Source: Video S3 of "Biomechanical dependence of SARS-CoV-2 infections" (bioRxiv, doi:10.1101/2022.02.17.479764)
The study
The authors put lentiviral particles carrying the SARS-CoV-2 Spike protein (wild type or the D614G variant) on cultured human cells, and ask how the stiffness and fibre density of the growth surface relate to infection.

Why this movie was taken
It is one of four quality-control movies of the virus preparations. The file has no caption. The cells are probably HEK293T, with or without added ACE-2, the receptor for Spike; the exact cell line is unsure. The particles may carry D614G Spike, wild-type Spike or the control envelope protein VSV-G; this is also unsure. Grey is transmitted light, showing the cells. Green is the ZsGreen channel; the virus carries the ZsGreen gene, so a cell makes this protein only after successful viral entry. Single panel, probably an IncuCyte ZOOM with a 10x objective. Field 1.70 x 1.27 mm, scale bar 300 µm. The printed clock runs from day 0, 0:00 to day 2, 22:24, in 37 frames roughly 2 h apart.

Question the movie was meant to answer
Do these cells express the viral reporter after exposure to this preparation, and if so, when and in how many cells?

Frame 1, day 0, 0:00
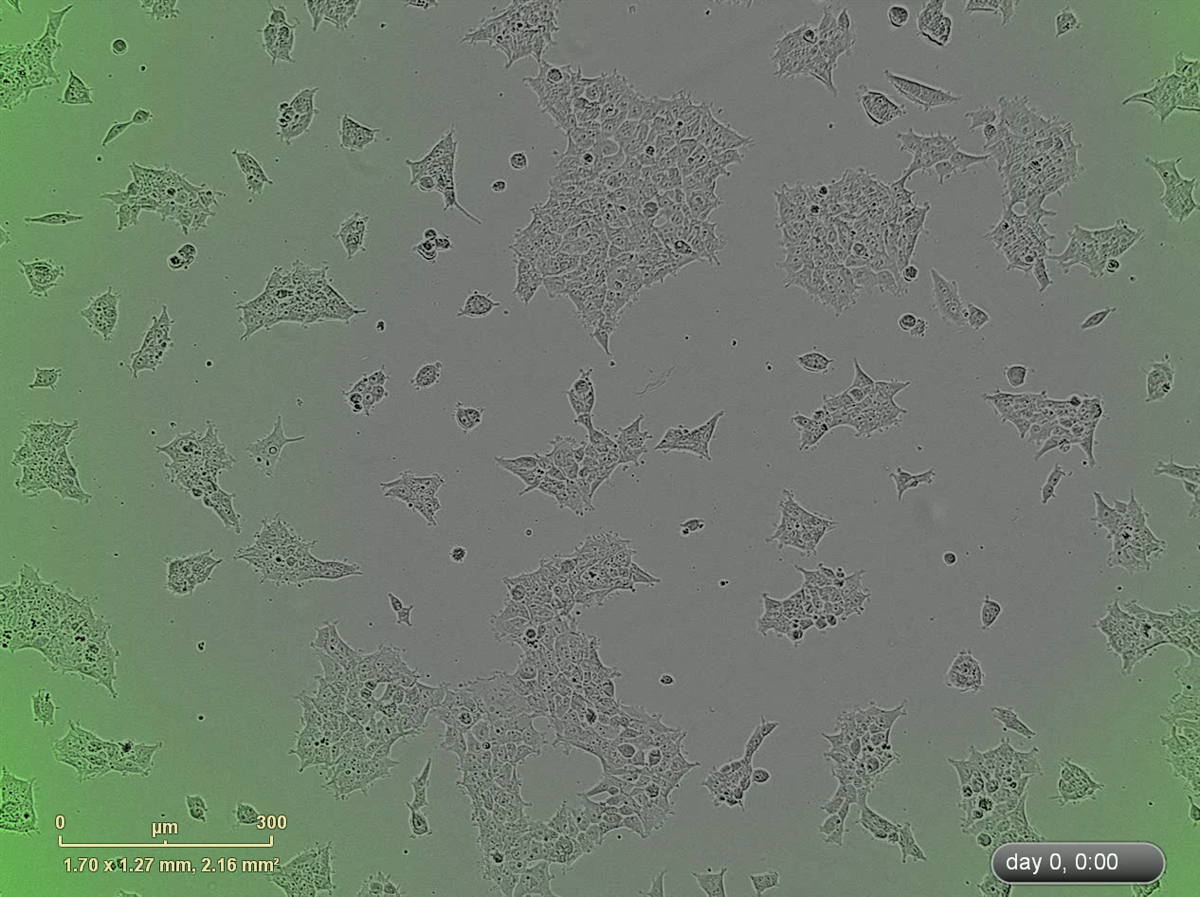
The system is a sparse culture of human cells, probably HEK293T, exposed to lentiviral particles that carry the ZsGreen gene. The envelope protein decides which cells the particle can enter: Spike binds ACE-2, which HEK293T cells make very little of unless it is added, whereas VSV-G uses the widespread LDL receptor family. After membrane fusion, the viral RNA must be reverse transcribed, reach the nucleus and normally integrate; the cell then has to transcribe, translate and mature ZsGreen. In other lentiviral work this takes roughly half a day to two days, so the reporter marks the end of a chain of steps, not the moment of entry.

At clock zero the cells are attached and appear healthy. They grow as flat, tightly joined islands with spiky protrusions at their free edges, alongside singles and small clusters, leaving much bare surface for growth. A few rounded, refractile cells could be dividing, loosely attached or dying; one frame cannot say which. No cell stands out in the ZsGreen channel. The glow toward the field margins also covers cell-free surface, so it is background, not expression. This is expected so early and does not yet tell us whether any virus has entered.

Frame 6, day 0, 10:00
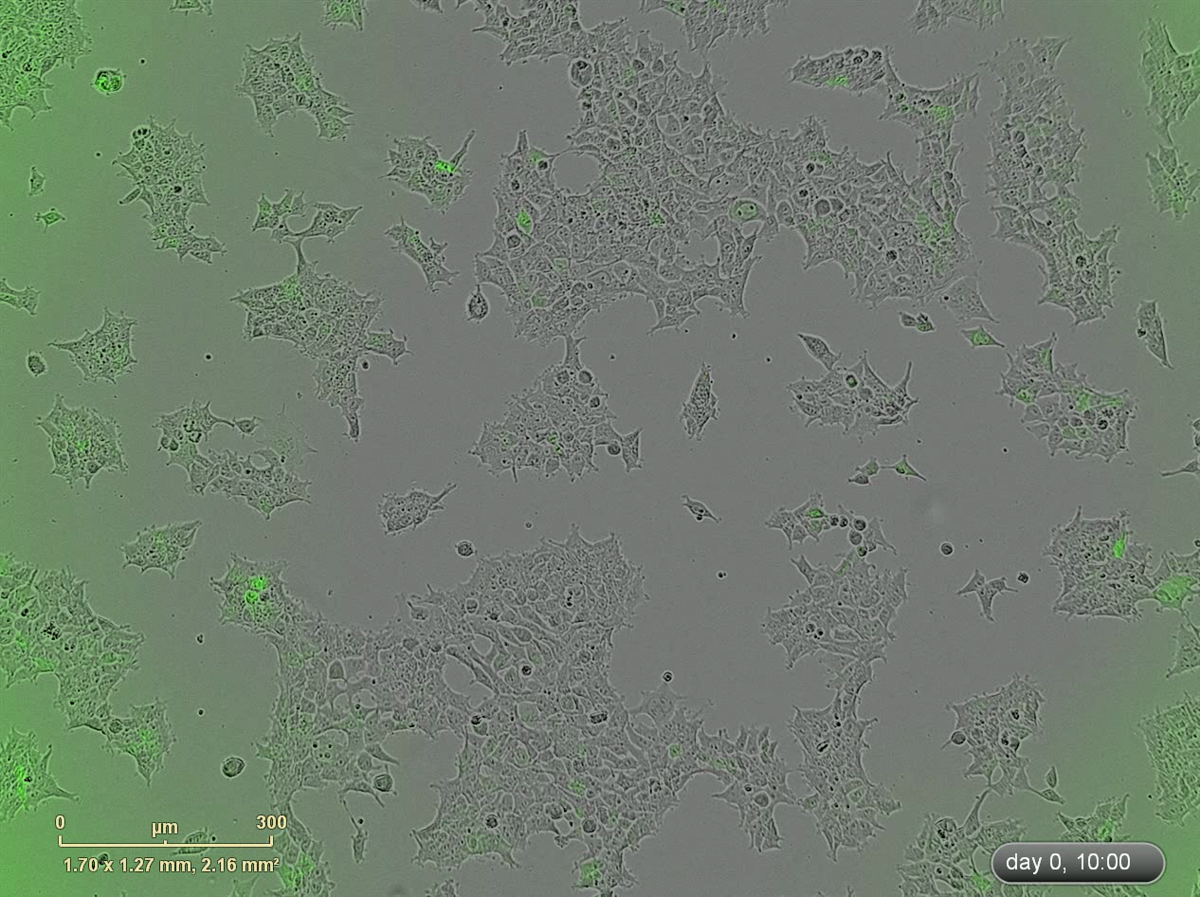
The first cells have now become ZsGreen-positive, so the preparation probably contains particles that can enter these cells. The reporter is first faintly visible in a few cells around 6 h, is clear by 8 h and reaches more islands by 10 h. It follows individual cell bodies, unlike the marginal glow over bare surface. Brightness varies widely: one or two bright cells sit among dim or dark neighbours in the same island, probably because cells differ in how many particles they took up and how far reverse transcription and expression have progressed.

This is earlier than the half day I gave as typical. The virus may have been added before clock zero, or unintegrated viral DNA may already be transcribed. ZsGreen protein or plasmid carried over in the preparation is also possible; a sustained rise would argue against protein carry-over alone.

Meanwhile the islands spread, shift and merge, including the two large upper ones. The culture remains attached and expanding, with no widespread cell loss.

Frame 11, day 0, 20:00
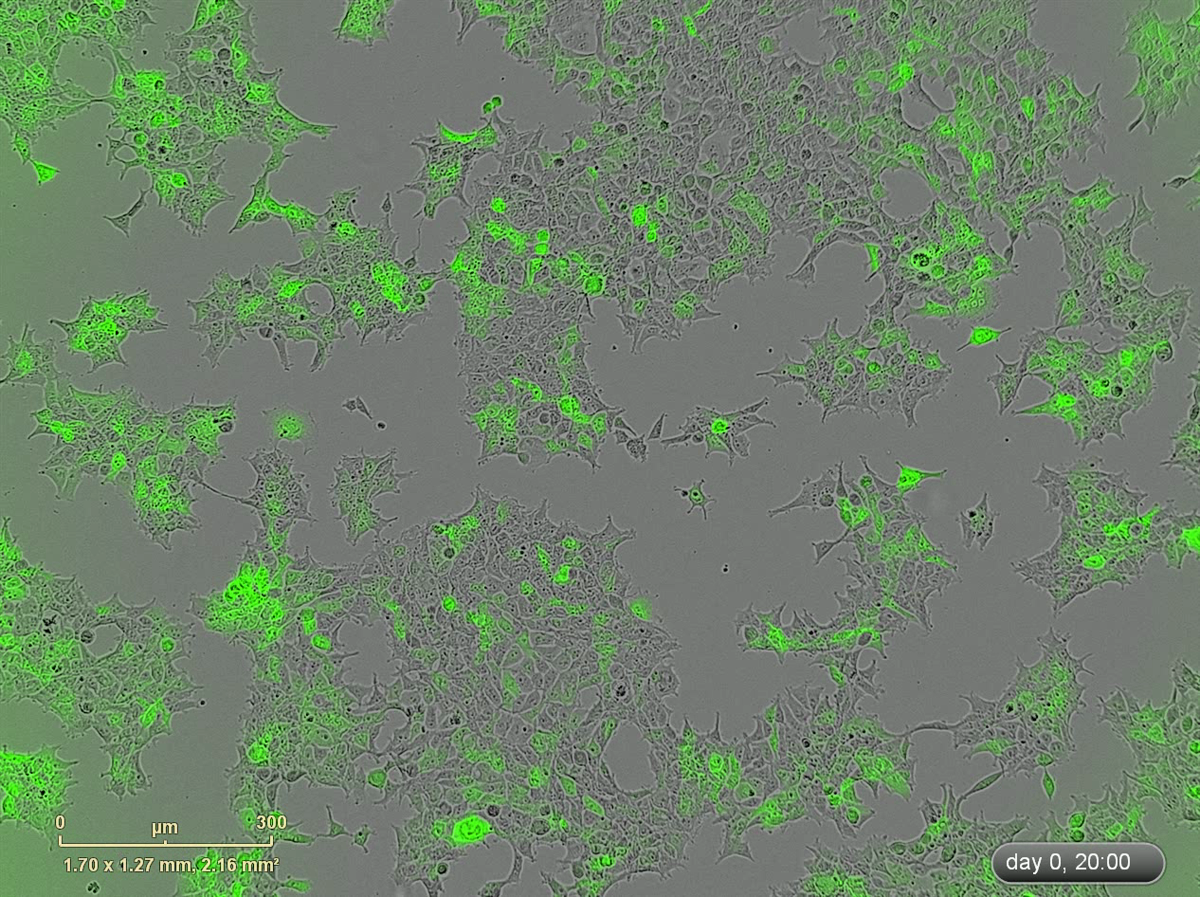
Many more cells are now making ZsGreen, and those that started early keep accumulating it. Between 10 and 20 h the signal climbs steadily: nearly every sizeable island gains positive cells, and the patch that was already bright in the lower-left island becomes intense. This continuing rise argues strongly against ZsGreen protein simply carried over with the particles; transduction is the likelier cause, though carried-over plasmid remains possible.

Expression stays very uneven, with bright cells beside dim or dark ones. Differences in the number of vector copies, integration site and start time probably all contribute. Bright neighbours may be sisters that inherited the same vector, or cells hit separately. Because such vectors are normally unable to replicate, late-appearing cells more likely reflect slow expression than spread from cell to cell. The centres of the large sheets look dimmer, but uneven background prevents a firm comparison.

The islands meanwhile expand and join, and positive cells remain attached, so expression is not causing obvious toxicity.

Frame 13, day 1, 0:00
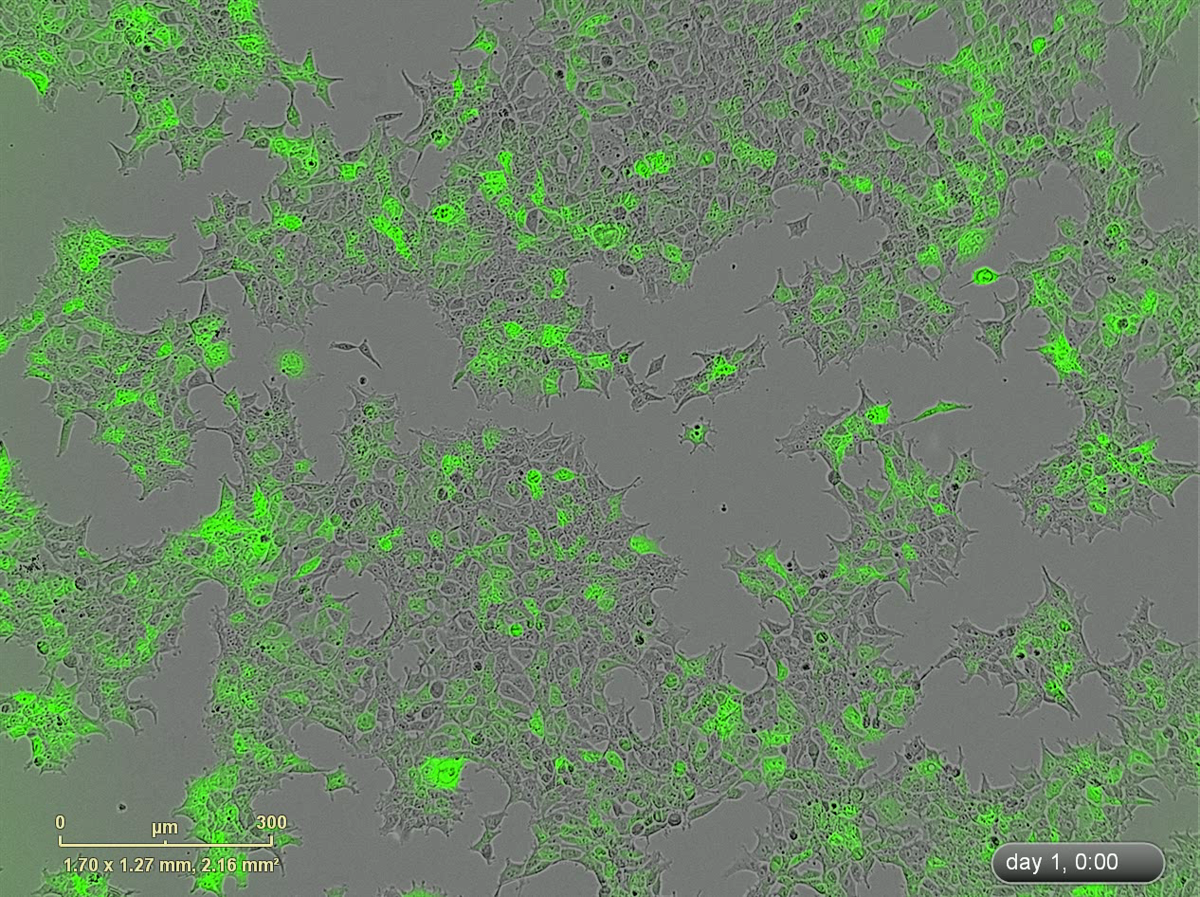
ZsGreen keeps building up, now more clearly inside the large sheets, where additional positive cells appear in both the upper and lower ones. Being deep in a sheet therefore does not prevent expression, which weakens the dimmer-centre pattern I raised at 20 h. Many cells remain dim or dark, including an isolated pair in the open gap, so expression is widespread but not universal.

The islands close ranks quickly. Two small islands join the sheet below them, and a hole in the upper-left island seals by 24 h. Spreading and cell contacts probably drive most of this over only 4 h, with division adding cells.

The very bright body in the lower sheet persists and looks several times wider than its neighbours. It may be a tight cluster of strongly expressing cells or a fused, multinucleate cell. Spike can fuse ACE-2 cells, but nuclei cannot be counted here, and this does not identify the envelope.

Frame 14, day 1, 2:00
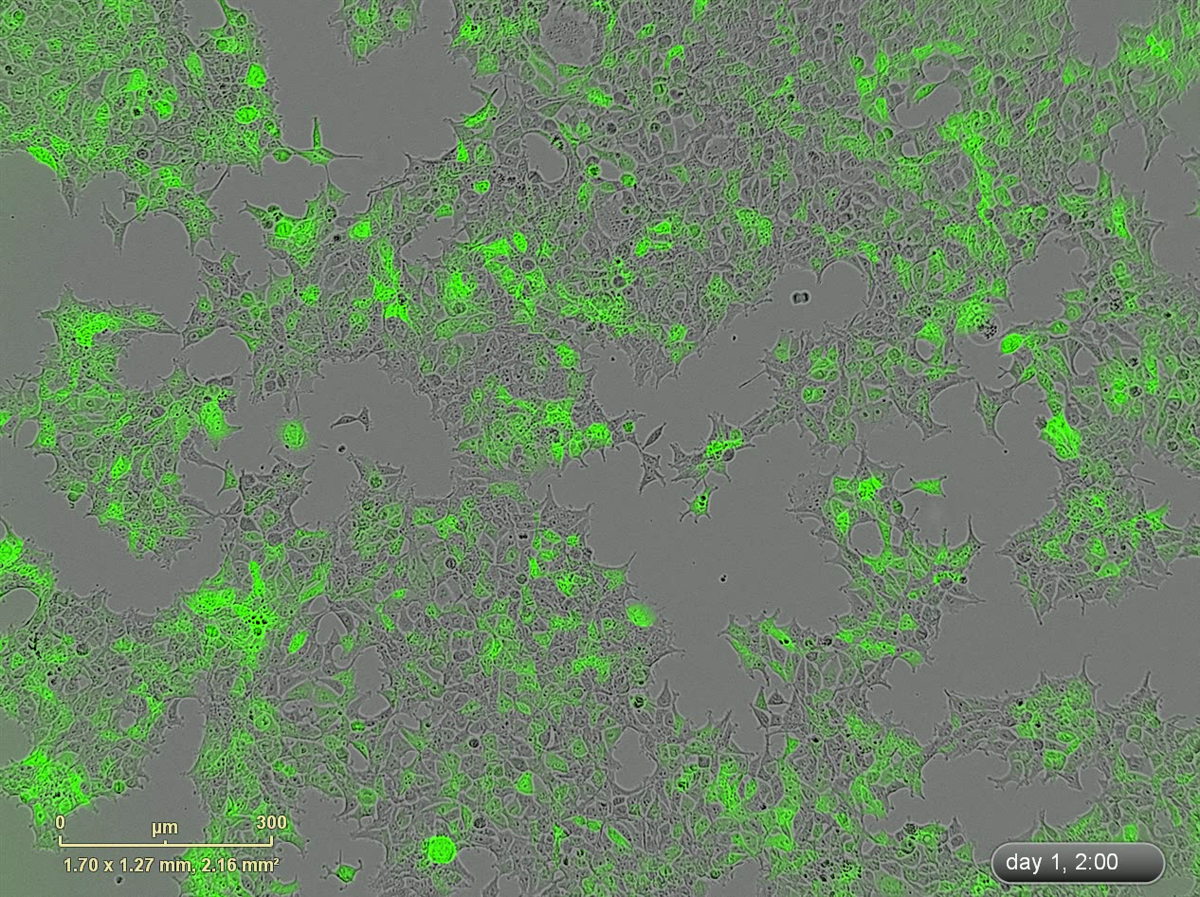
Division is adding cells to this culture as well as spreading. A lone spiky cell in the open gap has become a tight, rounded doublet within 2 h, which is best explained by a cell that rounded up and divided. The pair shows no evident ZsGreen, so growth can add unlabelled cells as well as inheritors of the vector. The whole view has shifted, so cells newly visible along the top margin are not new growth.

The very bright body in the lower sheet has drawn in its irregular outline, about 56 by 46 µm at 0:00, to form a compact ball roughly 40 µm across. This makes one large, perhaps fused, cell more likely than a loose cluster. It could be entering mitosis, detaching or starting to die.

Islands keep exchanging contacts: the left island drops one thin bridge to the upper sheet and makes another nearby. ZsGreen remains widespread and uneven, with no clear jump over this short interval.

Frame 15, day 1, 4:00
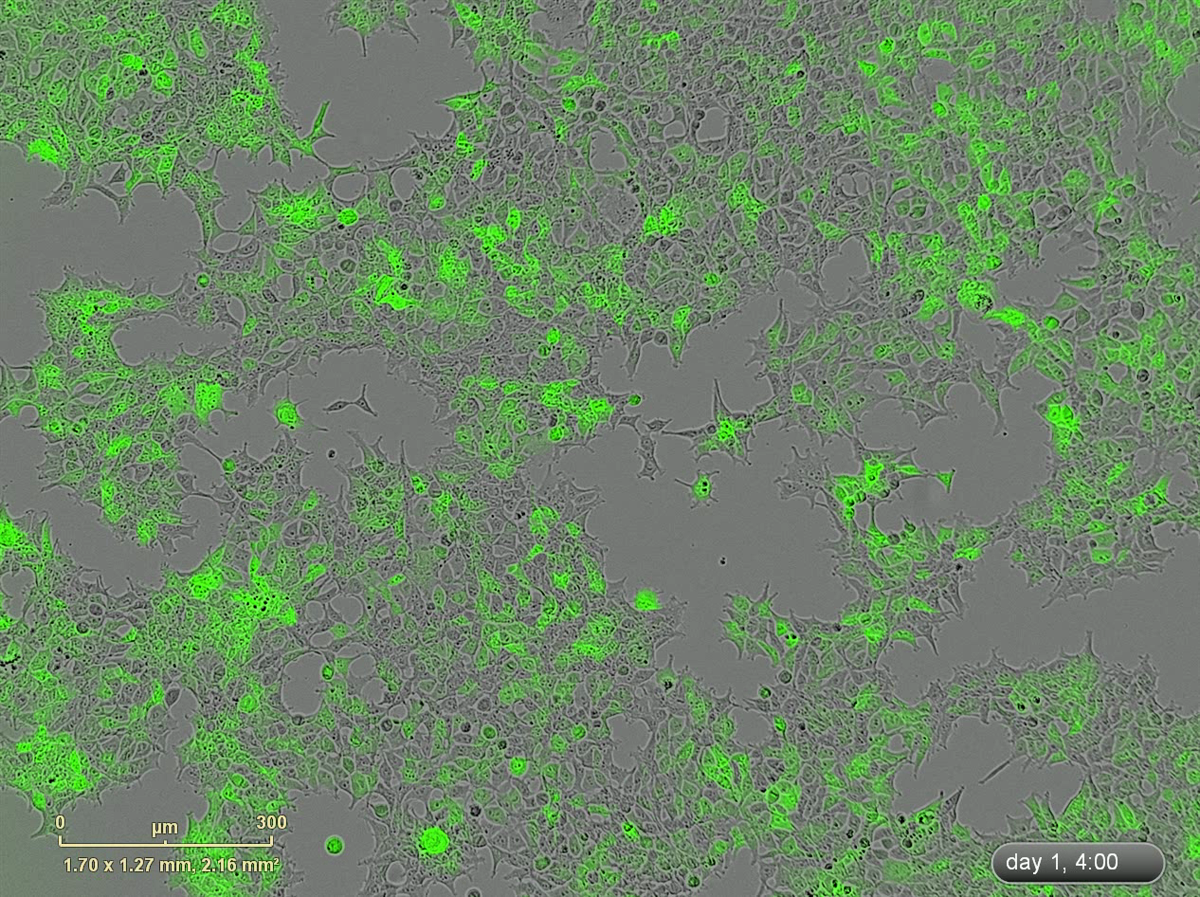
Cells keep switching between rounded and spread states as the sheets close in. A large ZsGreen-positive cell in the left-hand gap, round and partly out of focus at 2:00, now lies flatter and extends several thin processes. It has therefore re-adhered rather than died, with no division visible. The opposite probably happened near the lower margin, where a spiky, dimly positive cell seems to have become a smooth sphere. Mitosis is a good candidate, and its stronger signal may partly reflect a thicker cell rather than new ZsGreen. The rounded doublet in the central gap no longer stands apart; its daughters have probably spread into the nearby sheet edge.

The left island now joins the upper sheet more broadly, and the two right-hand islands touch. The very bright giant body stays put within a ragged, attached fringe, making detachment less likely. The unlabelled pair remains dark, so expression is still incomplete, with no clear jump in positive cells.

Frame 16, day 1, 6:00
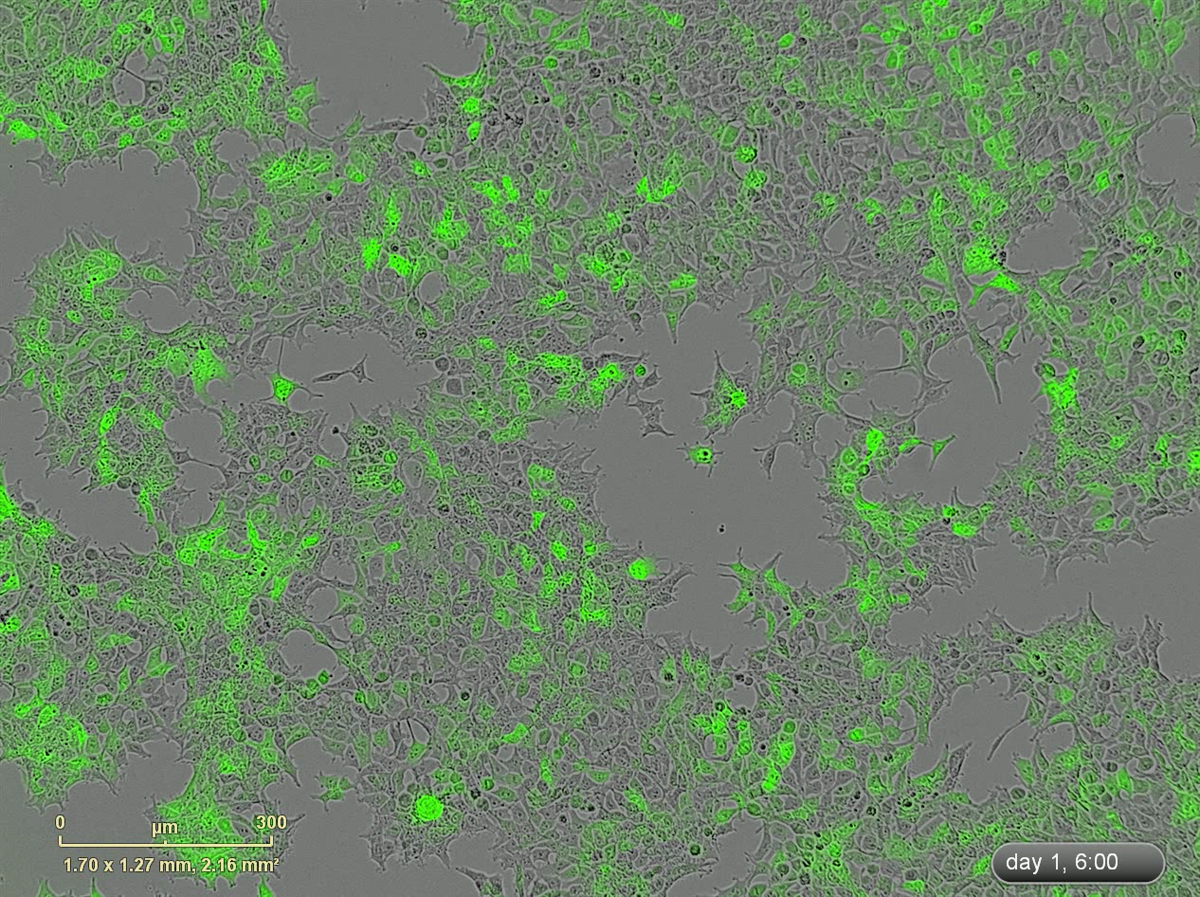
Cells are re-spreading and bridging the remaining gaps, while ZsGreen shows no clear rise beyond frame-to-frame variation. The smooth sphere near the lower margin, about 30 µm across at 4:00, has flattened into a spiky, dim patch with three lobes. The patch holds about as much total ZsGreen as the sphere did, so no other positive cell needs to have joined it, and its area is nearly double, which supports my suggestion that the earlier brightness partly came from thickness. A completed mitosis fits, and the three lobes hint at an unusual three-way division. The whole view has shifted again, so apparent common movement is not migration.

The large ZsGreen-positive cell in the left gap now holds a long thin process up to the upper sheet and meets the advancing edge below, so single cells can help link sheets. The dark pair beside it remains dark. Contacts are not all permanent: the small central cluster has lost its thin link to the left.

In the lower sheet, a dimly positive patch of flat cells has turned into a clump of rounded, refractile bodies. Related cells dividing together, local loosening or contraction of a fused mass could explain this. The giant bright body remains compact and attached, with no sign of division.

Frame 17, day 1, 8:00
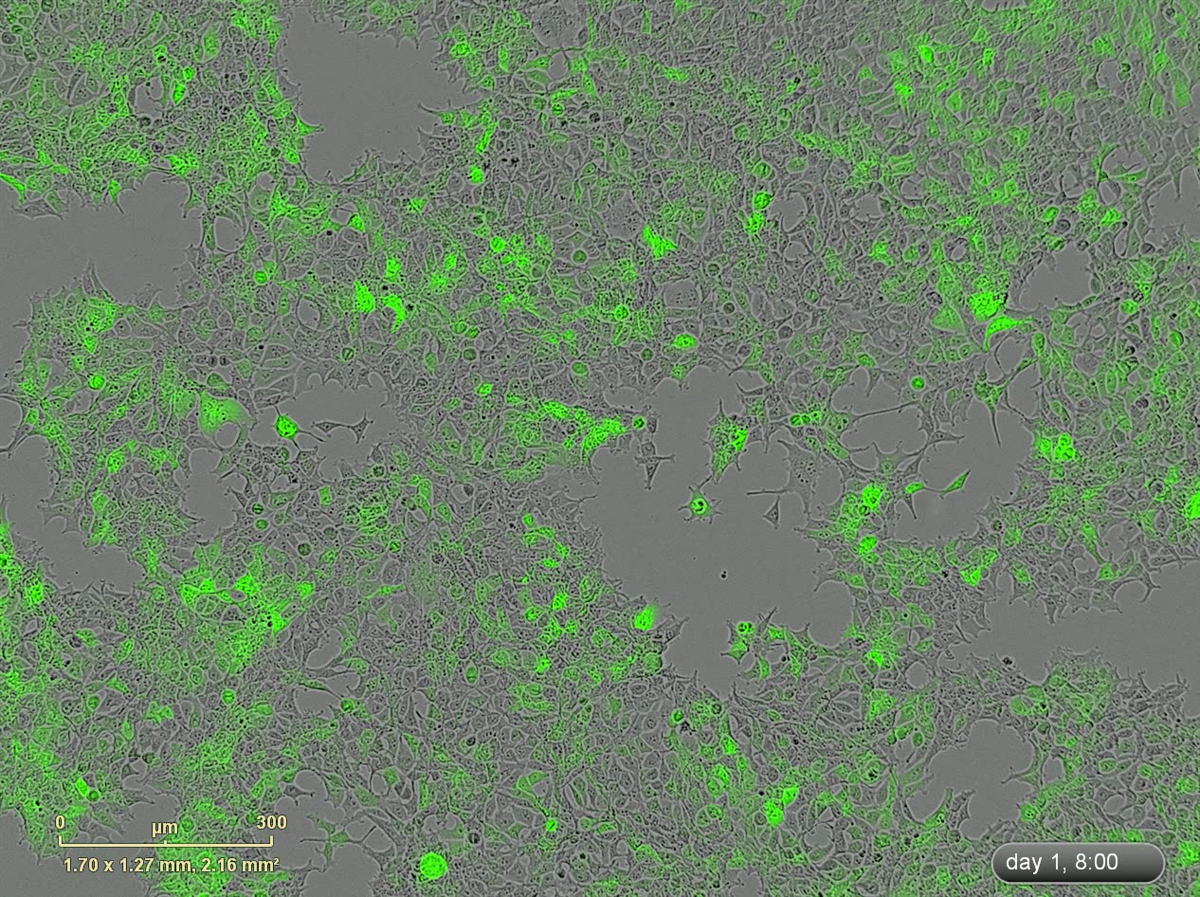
Mitosis is now recognisable directly. Several rounded cells in the central sheets carry a dark bar across the middle, as a metaphase plate seen edge-on would look, and beside the left gap one cell shows two parallel bars, probably chromosomes separating in anaphase. Some of these rounded cells are ZsGreen-positive and the anaphase-like one is not, so both populations appear to be growing.

Near the lower margin, the three-lobed patch has resolved into three dimly positive cells pulling apart from a shared point. One sphere therefore probably divided into three. In other human cells such multipolar division often follows polyploidy or fusion (PMC6721694); a cell slipping in between frames is a less likely explanation.

The refractile clump in the lower sheet has largely settled back into a flat, dimly positive patch. That makes lasting detachment or death unlikely and favours near-synchronous division or a brief contraction.

In the left gap, the ZsGreen-positive cell has shortened its tether, rounded up and moved nearer the upper sheet, perhaps pulling itself along, while the gap narrows from its right end. The dark pair there remains dark. The giant bright body is unchanged, and ZsGreen shows no clear overall rise; the view has shifted again.

